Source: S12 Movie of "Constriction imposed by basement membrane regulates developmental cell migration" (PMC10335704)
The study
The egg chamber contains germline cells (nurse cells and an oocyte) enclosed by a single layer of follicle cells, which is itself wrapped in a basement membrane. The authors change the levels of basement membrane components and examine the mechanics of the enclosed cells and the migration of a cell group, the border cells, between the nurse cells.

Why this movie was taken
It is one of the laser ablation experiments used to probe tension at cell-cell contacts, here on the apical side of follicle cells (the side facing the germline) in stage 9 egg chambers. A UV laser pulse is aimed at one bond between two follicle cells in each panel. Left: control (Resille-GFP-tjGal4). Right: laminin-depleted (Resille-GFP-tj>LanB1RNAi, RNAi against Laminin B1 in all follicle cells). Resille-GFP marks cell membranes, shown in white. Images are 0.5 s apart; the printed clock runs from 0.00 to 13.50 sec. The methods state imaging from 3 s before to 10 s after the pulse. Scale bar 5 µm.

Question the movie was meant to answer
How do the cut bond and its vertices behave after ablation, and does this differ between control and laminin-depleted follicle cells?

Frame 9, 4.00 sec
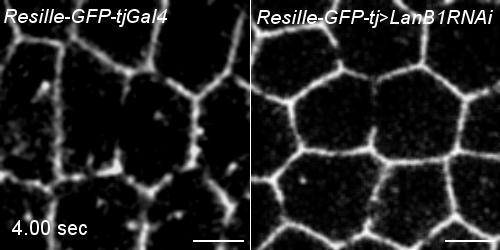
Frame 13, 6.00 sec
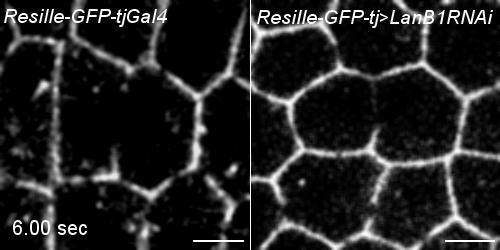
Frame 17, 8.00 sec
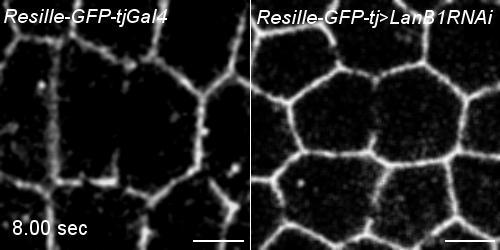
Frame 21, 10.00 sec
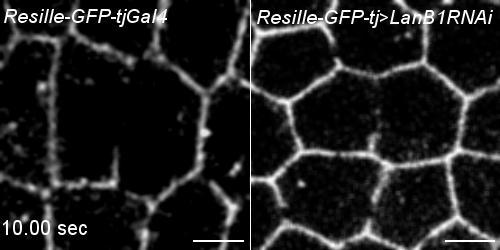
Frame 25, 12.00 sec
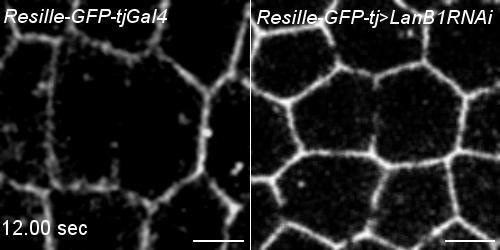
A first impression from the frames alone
The control stub lengthens after the cut: its tip stays almost in place while its vertex retreats. Seen: just after the pulse the lower stub is about 2 µm long. In several late frames (21, 24, 28) it is about 3.5 to 4 µm long. The vertex has moved outward by roughly 2 µm while the tip stays within about 1 µm of where it was, so most of the later opening appears as longer stubs and less as a wider dark gap. The upper stub also persists and does not shorten into its vertex. The notes called the stub lengths fluctuating, and the frame-to-frame flicker is real, but there is a trend beneath it. Inference: a freely severed membrane end under tension should be carried back with the vertex or shrink. A stationary tip suggests the visible end is anchored, for example to deeper lateral membrane or to the opposite stub through a dark stretch, or that it marks the edge of a bleached zone on continuous membrane that is being stretched. The pulse may then have cut the contractile junctional cortex while leaving the two cells joined by membrane in the control too. That weakens the argument that only the depleted cut was incomplete.

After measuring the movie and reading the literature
Control membrane stub grows little, one side only
After a laser cut between two control fly follicle cells, only one of the two leftover membrane stubs grows, slightly and only in its faint outer part, so this movie does not show that the two cells stayed joined; a gap signal that appears gradually is measured only in the two laminin-depleted follicle-cell bonds.

Against the claim first: the control membrane cannot be shown to be continuous here, one of the two stubs does the opposite of what was reported, and the tests that would decide (z-stacks, actin or cadherin, bleach-only pulse, unclipped data) cannot be run.

When a contact between two cells is cut, its vertices spring apart and the authors read that as cortical tension. The first reader thought the control stubs stretched while their tips stayed put, so that the cells might still be joined by membrane.

The lower stub does lengthen, from 2.7 to 3.5 µm at a low threshold, but the trend reaches p<0.05 at only 2 of 5 thresholds and disappears in its brighter part. Its tip retreats at about half the vertex speed. The upper stub does not lengthen, and its tip leaves at least as fast as its vertex. Of the 3.4 µm of further opening, 2.1 to 3.0 µm is wider dark gap. One neighbouring bond loses half its brightness and another does not, so focus or tilt changes could make the small gain. I think an ordinary recoil with a flickering, focus-sensitive stub is the likeliest account (50%).

Other movies give a mixed picture. In S11, four of four stubs lengthen at one threshold, making 5 of 8 over both follicle-cell movies. A test of the best path through the gap against side windows shows a bridge in 2 of 2 laminin-depleted follicle bonds: it rises gradually in S11, to 44 against 0-1 beside it, and is faint in S12, 22-31 against 4-10. Neither control shows this early. S12 control reads zero, but its display is clipped to black. S11 control gets a line only in its last 2 s, next to a bleb-like structure, which could be resealing, membrane entering focus or recovery. Nurse-cell bonds, hit with a far stronger pulse, do not refill in 3 of 3, and control stubs shorten by 2.4 to 4.4 µm, so the method detects retracting ends.

So the evidence for incomplete cutting lies with the depleted bonds, and does not extend to this control; that is opposite to the reader's conclusion. Whether the membrane was bleached, opened and resealed, or merely out of focus is untested, and there is one bond per condition.

The paper plots vertices only. Figure 5H shows this same bond with its stubs, uncommented; Figures 4 and 6, S5 Fig and the response letters add nothing on cut completeness in the parts read. That weak pulses bleach without cutting is known (PMC10366990). What is left is a small methodological note: tips and gaps, not only vertices, are worth tracking.

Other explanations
(1) Edge of a bleached zone on continuous membrane, with marker spreading back (about 25% for the S12 control; about 60% for the LanB1 follicle bonds). FOR: S11 LanB1 path signal rises gradually 1, 4, 11, 19, 35, 29, 44 against side windows of 0-3 (before the pulse 127); S12 LanB1 is 15 to 22-31 against 4-10 (before 162). Follicle pulse 75 mJ, 4 ms; nurse-cell pulse 1,000 mJ, 20 ms. AGAINST for controls: S12 control 0-1 (clipped); S11 control is not above side windows for most of the movie (24-28 vs 19-43), and a fixed-window measure even falls, 16 to -26, as the line moves out. No diffusion fit.
(2) Severed ends that reseal or regrow (about 10% S12 control). FOR: in S11 control a line appears late, corridor 20 (f20) to 35 (f25) to 45 (f28) against side windows of 22-38 at f28, beside a bleb-like structure. Late and abrupt, so it is not clean bleach recovery either; focus change is possible.
(3) Tip anchored, or bleached membrane simply stretched (about 15%). FOR: lower S12 tip moves at half vertex speed. AGAINST: upper tip does not.
(4) Whole-field drift: rejected; fiducials move in different directions and length is drift-independent.

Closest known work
Nearest opened: PMC10366990 (passages), Drosophila recoil protocol: too little power 'will only cause bleaching of the fluorescent signal but will not rupture the cytoskeleton'. Same caution; differs in cell type (tracheal), marker (actin) and no stub tracking. Left as new: only the description of tip, vertex and gap in four follicle-cell bonds.
PMC5703647 and PMC4775222, opened as passages: junction ablation with vertex kymographs; no tip analysis in passages read. PMC6424563, passages: Xenopus junction ablation where vertex separation follows loss of adhesion between cells. PMC9687003: only cites ablations. Nine searches found no report of stub tips in follicle cells; classic nanosurgery papers were not opened.

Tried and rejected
My earlier claim that both genotypes refill alike: withdrawn after the path test with side windows; a control line is seen only late in S11. Single-frame lengths: flicker. Max-kymograph impression of a stationary tip: not borne out by regression. Junction tracking in S11 LanB1 fails after about f20 because the line closes; discarded. S11 and S12 LanB1 stub lengths used one threshold only. In S12 LanB1 the lower tip jumps at f23-28 (2.5 to 4.8 µm) because it joins the bridge signal; counted as not lengthening.

